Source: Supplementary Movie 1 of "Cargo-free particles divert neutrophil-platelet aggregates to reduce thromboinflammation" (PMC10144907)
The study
The authors use intravital microscopy of blood vessels in the mesentery of living, anaesthetised mice with systemic inflammation to ask how injected polymer particles carrying no drug affect neutrophils and platelets at the vessel wall.

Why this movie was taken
It is the inflamed control without particles. A 3-4 week old female C57BL/6 mouse received labelling antibodies into the blood by retro-orbital injection and 5 mg/kg bacterial lipopolysaccharide (LPS) into the peritoneum; the exteriorised mesentery was filmed 3 h later with a 25x oil objective. Blue: neutrophils (anti-Ly6G Brilliant Violet 421). Red: platelets (anti-GP1b DyLight 649). Green is the channel used for particles in other mice; none were given here. Brightfield was also recorded. Single panel; vessels chosen were about 150 µm wide. 60 frames; the printed clock runs from 0 to 49.571 s, about 0.84 s per frame (the methods state 100 ms intervals). Scale bar 10 µm.

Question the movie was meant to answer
In an LPS-treated mouse given no particles, how do labelled neutrophils and platelets behave in a mesenteric vessel, and where are they relative to each other and to the vessel wall?

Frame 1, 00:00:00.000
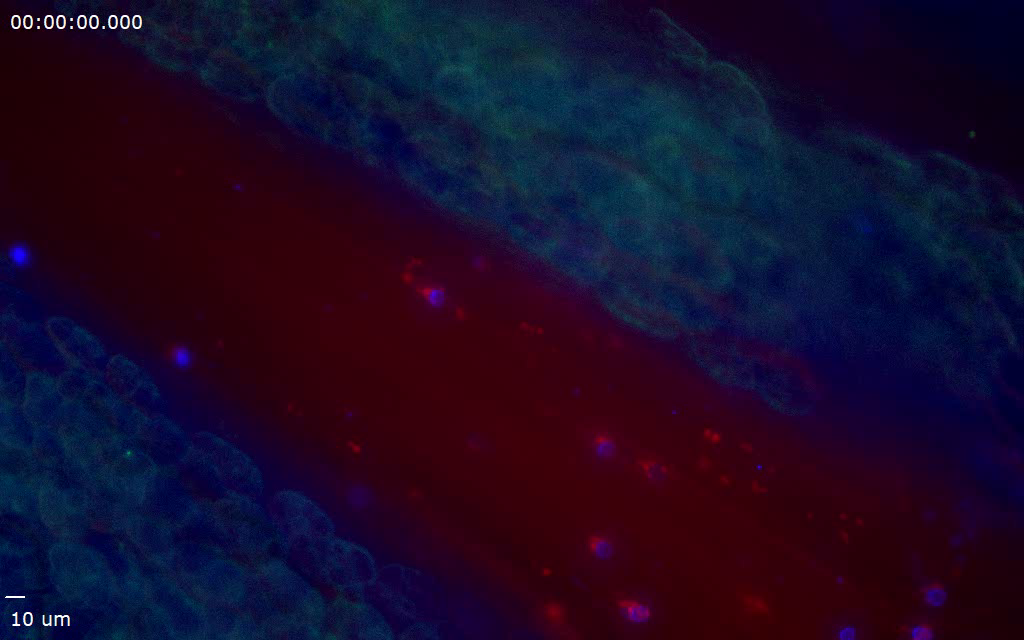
The system is the inner wall of an inflamed mesenteric vessel, probably a venule, running between lobules of fat whose rounded adipocytes border it. In resting vessels, neutrophils and platelets mostly travel past the endothelium in the bloodstream. Known from other work, LPS acting through TLR4 makes endothelium display P- and E-selectin and integrin ligands such as ICAM-1, so neutrophils tether, roll, arrest and crawl. Activated platelets can bind neutrophil PSGL-1 through P-selectin, and Mac-1 through GP1b, promoting further activation [PMC6255980]. This untreated control asks how much of that happens without particles.

Three hours after LPS, Ly6G-labelled neutrophils are already scattered through the vessel outline, several carrying GP1b-positive platelets. The platelets form caps on one side of the cell, facing the same way along the vessel on several neighbours, which suggests polarised neutrophils or alignment by flow. Of two bright neutrophils near one vessel margin, one overlaps a blurred GP1b signal about twice its surroundings, so it probably carries platelets too, while the brighter one shows none. Some small platelet groups sit apart from any neutrophil. The sharply resolved cells are probably slow or attached to the wall, whereas the diffuse GP1b haze probably combines fast-moving or out-of-focus platelets with free antibody. One frame cannot establish rolling, firm adhesion or flow direction.

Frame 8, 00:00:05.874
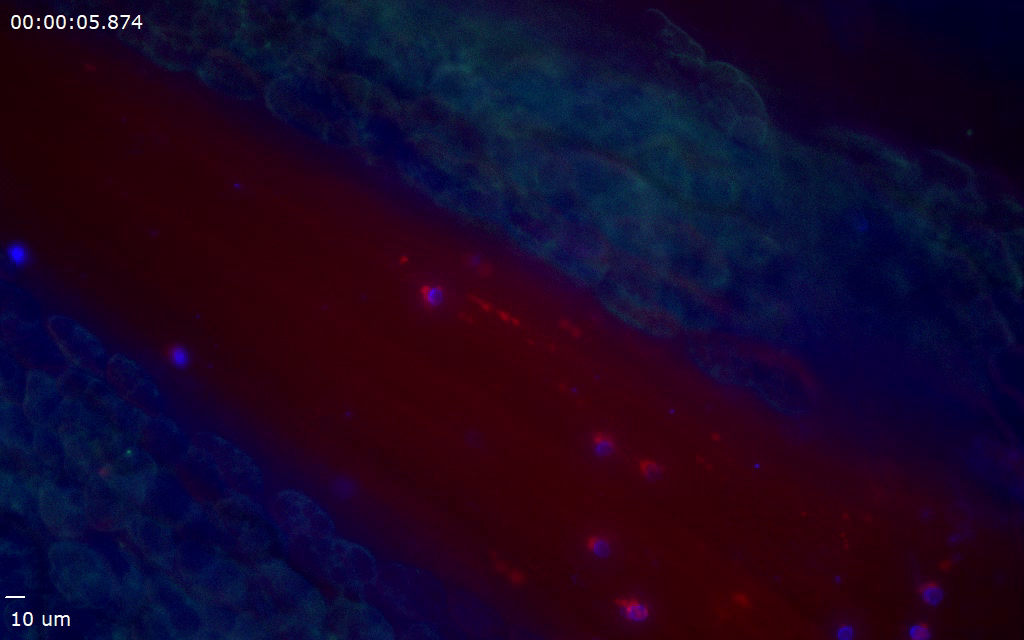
Most neutrophils in focus are arrested rather than rolling: over almost 6 s the platelet-bearing cells shift only about 1 µm, together with the surrounding fat, so they are held firmly to the vessel wall, probably by β2 integrins bound to ICAM-1. Their platelet caps stay in place too, and the blurred GP1b signal stays on the one marginal neutrophil that had it, so these contacts withstand flow for seconds. One blurred Ly6G-positive cell near the same margin moves roughly 8 µm along the vessel, consistent with slow rolling.

Platelets not carried on neutrophils turn over faster. The loose chain beside the uppermost neutrophil thins to a single spot while its cap remains, and a file of GP1b-positive platelets lengthens along the vessel axis near that cell. Its leading end creeps the same way as the rolling neutrophil, probably by brief bonds to endothelium. If that is downstream, the caps sit on the sheltered side, perhaps at the PSGL-1-rich uropod, which others have proposed as a platelet-binding site [PMC5116072]. Sampling every 0.84 s leaves individual platelet tracks uncertain.

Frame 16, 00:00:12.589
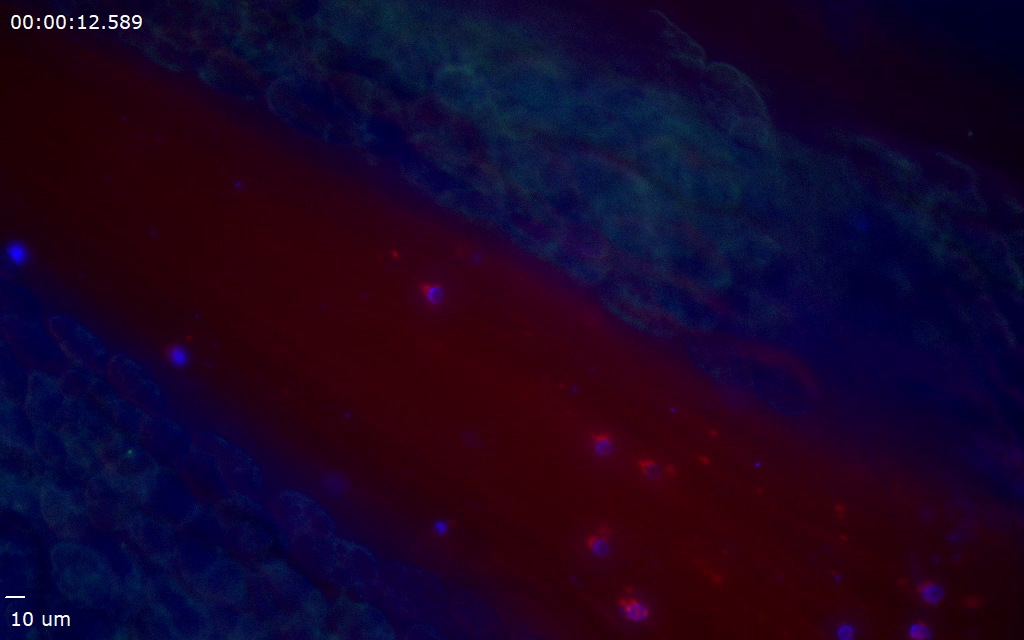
A newly arrived neutrophil is rolling along the vessel wall, and it carries no stable platelet cap. In the last 4 s this Ly6G-positive cell travels about 35 µm near one margin at roughly 9 µm/s. It probably covered ground faster just before that, if the cell glimpsed earlier is the same one. Such braking fits short selectin bonds forming and breaking, far slower than free blood flow is known to be. It passes close to loose platelets without visibly keeping any, so contact alone does not secure capture here.

Its direction matches the blurred neutrophil's slow creep, making this very likely downstream. The caps on the arrested neutrophils therefore face downstream, supporting the sheltered-side or uropod idea, though shear and polarity remain unseparated. Those caps persist, whereas the platelet file near the uppermost neutrophil disappears within a few seconds. A later pair lingers farther along the wall, then goes too, suggesting weak, reversible adhesion. A platelet group also now sits against the upstream side of one capped neutrophil, possibly a new attachment.

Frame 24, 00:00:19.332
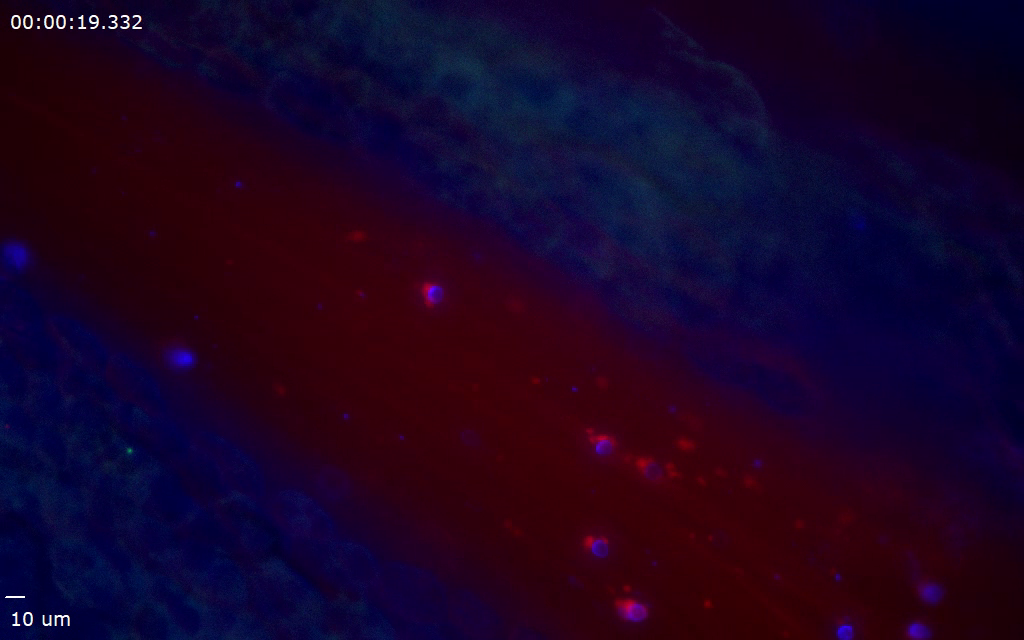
The rolling neutrophil breaks free into faster, uneven rolling, still without a platelet cap. From about 9 µm/s it speeds up to between 30 and 50 µm/s, then slows to about 11 as it reaches an arrested marginal neutrophil downstream around 18.5 s. There the two Ly6G signals now nearly merge, so it may be pausing on that cell, perhaps through L-selectin and PSGL-1, or simply passing it. Such uneven speed fits selectin bonds too few for steady braking. The blurred slow roller has held its place since about 10 s, so it has probably arrested.

Capped neutrophils blur while marginal ones sharpen at 15-17 s, then the reverse, which places the capped cells on the near or far wall and the others on the side wall. While the side wall is sharp, the marginal neutrophil that the roller will reach shows two or three GP1b-positive platelets, mainly on its downstream side, so caps are not confined to one wall. The brightest marginal cell shows at most a faint spot. The arrested neutrophils keep their downstream caps, and the platelet group upstream of one remains, supporting attachment. The many GP1b spots now around them may reflect refocusing rather than new recruitment.

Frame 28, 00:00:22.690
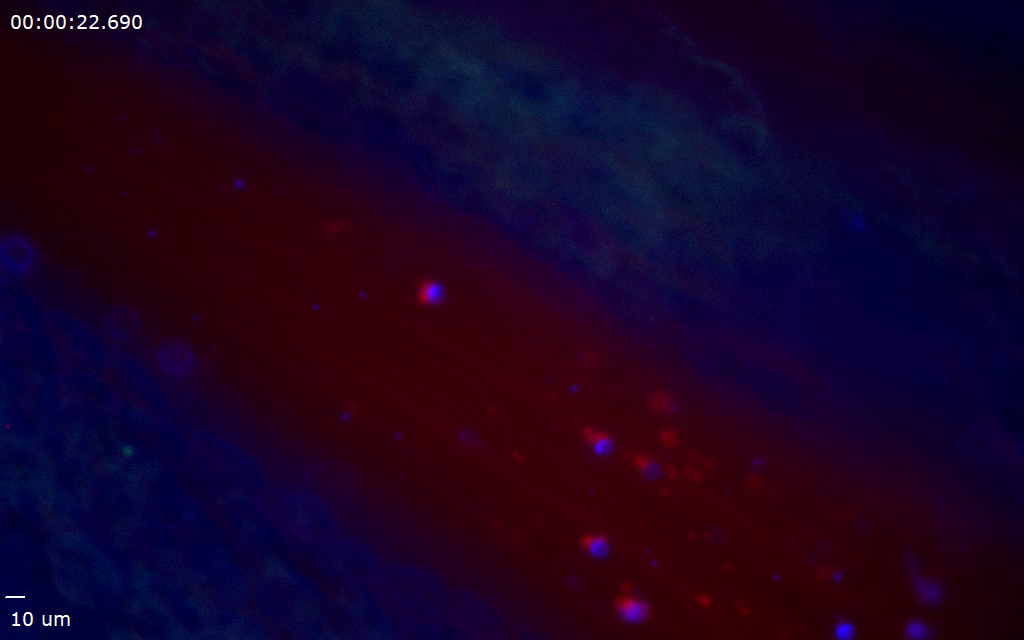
The rolling neutrophil only dwells at the arrested marginal cell, then leaves it and rolls on downstream. The two Ly6G signals overlap until about 21 s, then a second cell separates: it is roughly 23 µm beyond by 21.9 s and 32 µm by the end, slowing from about 30 to 10 µm/s. A cell that had simply rolled past at its earlier speed would have cleared the spot sooner, so a brief neutrophil-neutrophil or wall bond is likely. An exchange of places during the overlap cannot be excluded. Both cells are now defocused rings, so the platelets seen earlier on the arrested one could persist unseen.

The capped neutrophils remain arrested with caps still downstream. Several loose GP1b-positive platelets around and beyond them creep downstream at about 2-5 µm/s, which supports real, weak adhesion to the wall rather than refocusing alone. In other inflamed venules, GP1b or P-selectin can mediate such slow platelet translocation; here the partner is unknown.

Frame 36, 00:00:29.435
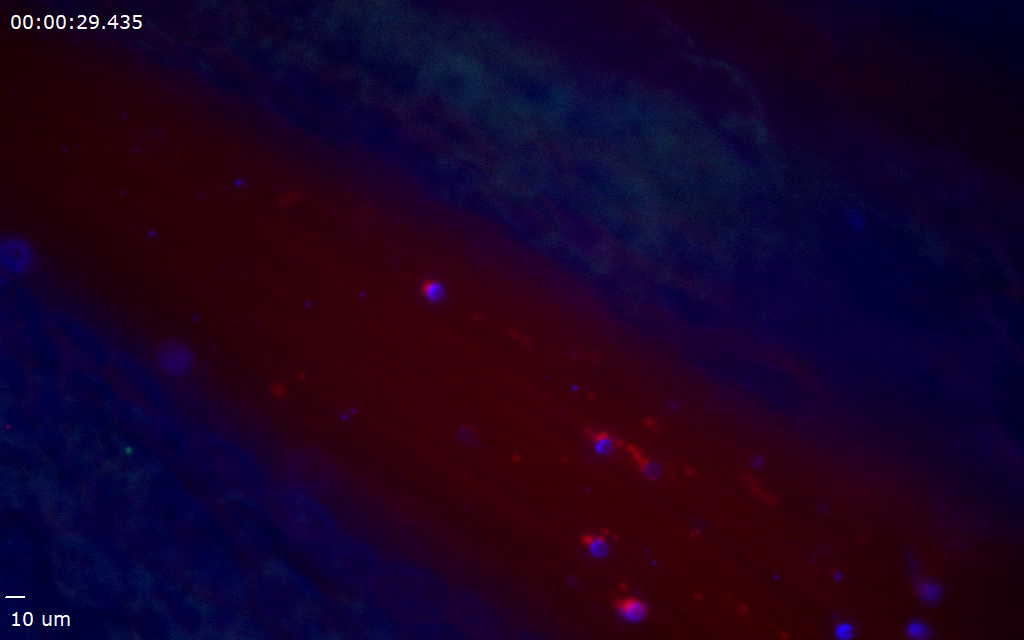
Adherent neutrophils are catching platelets that creep along the wall, and a platelet string now spans most of the gap between two of them. Around 25-27 s, loose GP1b-positive platelets from just upstream gather as a dense clump on the dimmer neutrophil of the central pair. By 28.6 s the clump has been drawn out downstream, and at 29.4 s it reaches toward the neighbouring neutrophil, whose cap persists. Flow probably stretches platelets tethered to the first cell, to each other or to endothelium. P-selectin-PSGL-1 and Mac-1-GP1b are candidate bonds, but the string could also be platelets passing in file.

Another capped neutrophil gains small platelets beside its cap, while all capped neutrophils in focus stay arrested. Upstream of the central pair, a faint neutrophil creeps downstream at about 1.4 µm/s with a single platelet riding on its leading side, so platelets can also travel on a moving neutrophil. The marginal roller, last moving at about 16 µm/s, is no longer distinguishable by 25 s; it probably detached or left focus, although a burst near its earlier top speed could have carried it out of view. The marginal neutrophils are too defocused to judge platelets.

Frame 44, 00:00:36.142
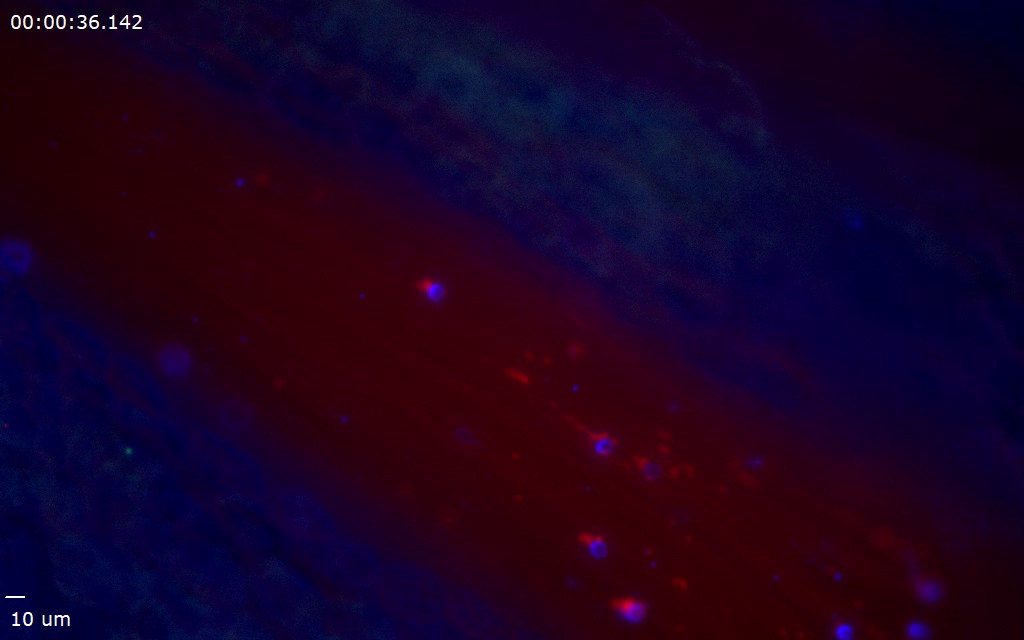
Platelet adhesion on these neutrophils is partly a relay: a loose aggregate moves from one arrested neutrophil to the next, then is released. The string between the central pair thus proves to be a transient passage rather than a lasting bridge. Its GP1b-positive mass leaves the dimmer cell and reaches the brighter neighbour by about 31 s, is drawn out on that cell's downstream side over the next 2-3 s, and has separated by 34.5 s. If the elongated group seen last is the same one, it sped up from about 10 to 30 µm/s once free. A thin strand still trails from the neutrophil, so some platelets probably stay tethered.

The central neutrophils do not move and keep small caps, which suggests a firmly bound core, perhaps through PSGL-1 or Mac-1, with outer platelets held weakly and pulled off by flow. More platelets gather upstream of the dimmer cell. Not every adherent neutrophil is stationary, however: downstream of the pair, a faint teardrop-shaped neutrophil without visible platelets advances downstream by 2-3 µm in 13 s. Its narrow tail trails upstream, as expected for the uropod of a crawling cell, so flow shelter explains downstream caps more easily than a rear-facing uropod does.

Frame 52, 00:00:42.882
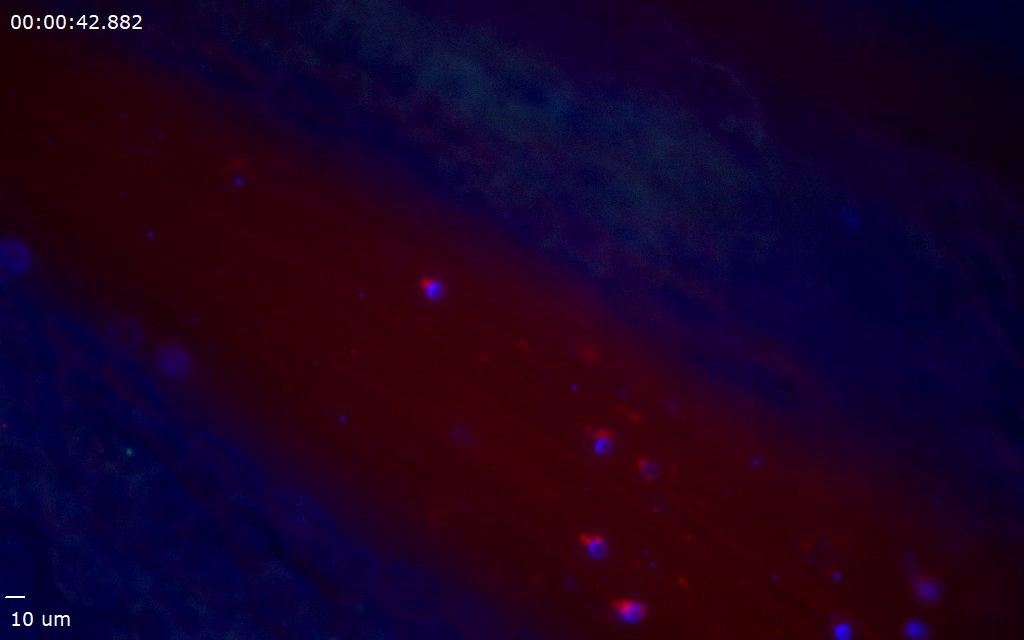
The second wave of platelets mostly slips past the central neutrophils, so an arrested neutrophil does not capture every aggregate that reaches it. The GP1b-positive platelets gathered upstream of the dimmer cell crowd around it until about 39.5 s, stretch along its flank by 40.4 s, then move downstream at roughly 10-15 µm/s. They slow beside the brighter neighbour, and by the end the crowd has thinned to small remnants. Brief bonds to endothelium, or platelet-platelet links pulled apart by flow, would explain this stop-and-go passage.

The brighter neutrophil stays arrested, but its trailing strand breaks up by 38.7 s and its platelets then sit mainly on its flank. I suggested a firmly bound core, but on this cell the cap seems to be replaced or rearranged within seconds. The caps on the uppermost and lower neutrophils persist downstream.

Two faint, out-of-focus Ly6G-positive cells keep moving downstream past the pair. One rolls at about 10 µm/s with no platelet travelling on it; the other, moving at about 1.8 µm/s, still carries a single platelet on its leading side. Carrying one platelet therefore does not by itself arrest a neutrophil.

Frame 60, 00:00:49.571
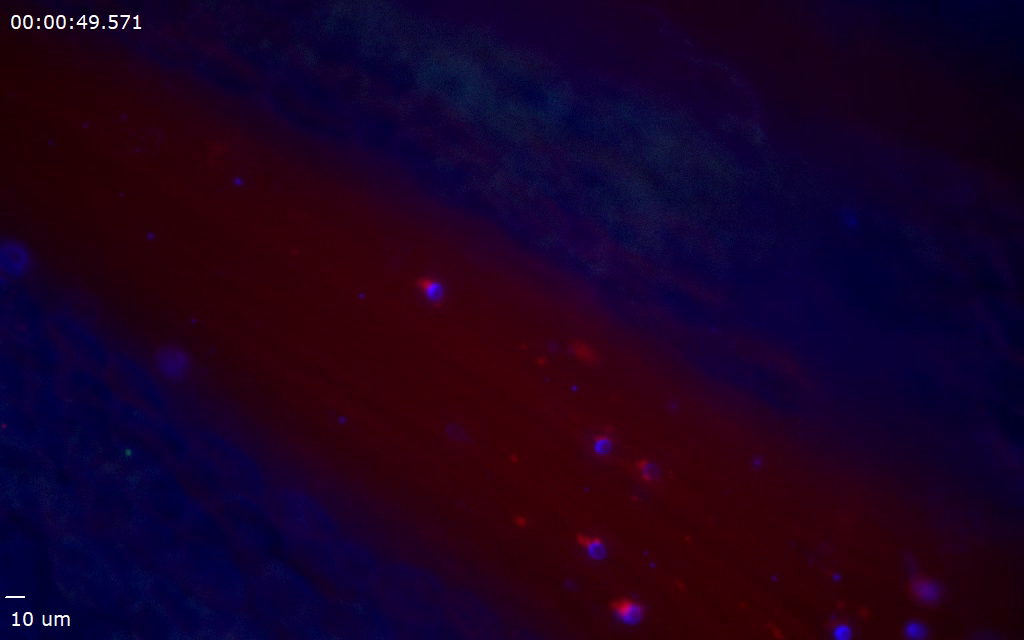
The brighter central neutrophil exchanges and loses platelets while staying arrested, so a neutrophil can hold the wall for much longer than it holds a given cap. GP1b-positive platelets still crowd its flank and downstream side at 45.4 s, and thin by 47.1 s. A small cap shows again at 48.7 s and only faint signal remains at the end, which counts against a firmly bound core on this cell. Its dimmer neighbour carries a clear cap from about 47 s and the uppermost neutrophil's cap hardly changes, so defocus alone is unlikely to explain the swings. Perhaps more P-selectin-PSGL-1 or Mac-1-GP1b bonds hold the stable caps.

Platelets also adhere without neutrophils: a blurred aggregate nearer the vessel margin stays in place and looks elongated by the end, probably bound to endothelium and stretched by flow. Smaller groups pause, then vanish.

Movement continues beside the arrested cells. The teardrop neutrophil has advanced about 6 µm since 22.7 s, roughly 14 µm/min, a crawling pace; the slow platelet carrier draws alongside the dimmer central cell; and the faint roller continues downstream at about 6 µm/s. Without particles, then, this LPS-inflamed wall holds arrested, crawling and rolling neutrophils, with platelet loads from stable caps to none visible.

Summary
LPS-inflamed endothelium probably holds neutrophils through β2 integrins, while activated platelets bind those neutrophils, one another or the wall more weakly. From 0 to 49.6 s, most in-focus Ly6G-labelled neutrophils stayed arrested, several carrying GP1b-positive platelets on their downstream side. One neutrophil without a visible cap rolled along a margin, at about 9 µm/s by 12.6 s and then up to roughly 50 µm/s. It overlapped an arrested neutrophil from about 18.5 to 21 s before a cell rolled on, most simply the same one. Fainter cells also moved: one rolled at about 7 µm/s (24-50 s), one moved at about 1.6 µm/s carrying a single platelet (19-50 s), and a teardrop-shaped one crawled about 6 µm (23-50 s).

Loose platelets behaved more dynamically. Around 25-27 s, an aggregate gathered on the dimmer central neutrophil. It stretched to its brighter neighbour by 29-31 s and was partly released by 34.5 s. A second wave mostly passed from about 39.5 to 43 s. The brighter neutrophil's platelets thinned by 47.1 s, partly returned at 48.7 s and were faint at the end, yet it stayed arrested; the uppermost and lower capped neutrophils kept theirs. Neutrophil arrest therefore outlasts some platelet contacts.

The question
The movie answers partly. Most neutrophils are arrested, at least three roll or creep (12.589 s; 18-22 s; 24-49.571 s) and one crawls. Platelets sit on the downstream side of several arrested neutrophils throughout (0, 22.690 and 49.571 s), exchange on the central pair (25-49 s), and also pause on the wall without neutrophils. Of the two bright marginal neutrophils, one carries platelets when the side wall is in focus (15-17 s) and the other shows at most a faint spot; after 21 s both are too defocused to judge. Capped cells thus occur on the near or far wall and on the side wall, but depth is inferred from focus, and 0.84 s sampling misses fast-flowing cells. In the companion movie of a mouse given no LPS, many Ly6G-labelled neutrophils pass or roll but almost none stays in place, so arrest rather than mere presence separates this pair. Two movies cannot establish how general that difference is, and without comparing particle-treated vessels this movie cannot show what particles change.

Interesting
1. Platelet caps face downstream on several neutrophils throughout. Polarised PSGL-1 could position them there, or flow could sweep platelets into the sheltered side. The crawling neutrophil's tail trails upstream, which favours shelter if its polarity is typical, but it carries no visible platelets. The orientation is clear; the cause is not. Imaging PSGL-1 with platelets in a flow chamber, then reversing flow, could separate these.

2. An aggregate passes downstream from one arrested neutrophil to another (25-35 s), and the second later loses most of its platelets while arrested (45-50 s). Such neutrophils might seed circulating aggregates. I am moderately confident of the transfer and of a net loss, which fluctuates. Faster imaging with P-selectin, Mac-1 or GP1b blockade could identify the bonds, using non-blocking labels because the labelling antibodies might alter adhesion.

3. Small Ly6G-positive specks, far smaller than neutrophils, hold fixed positions along the vessel for almost 50 s. They could be membrane fragments left by neutrophils, or antibody aggregates. Their persistence is clear, their identity uncertain. An isotype control and a genetic neutrophil membrane reporter would test this.

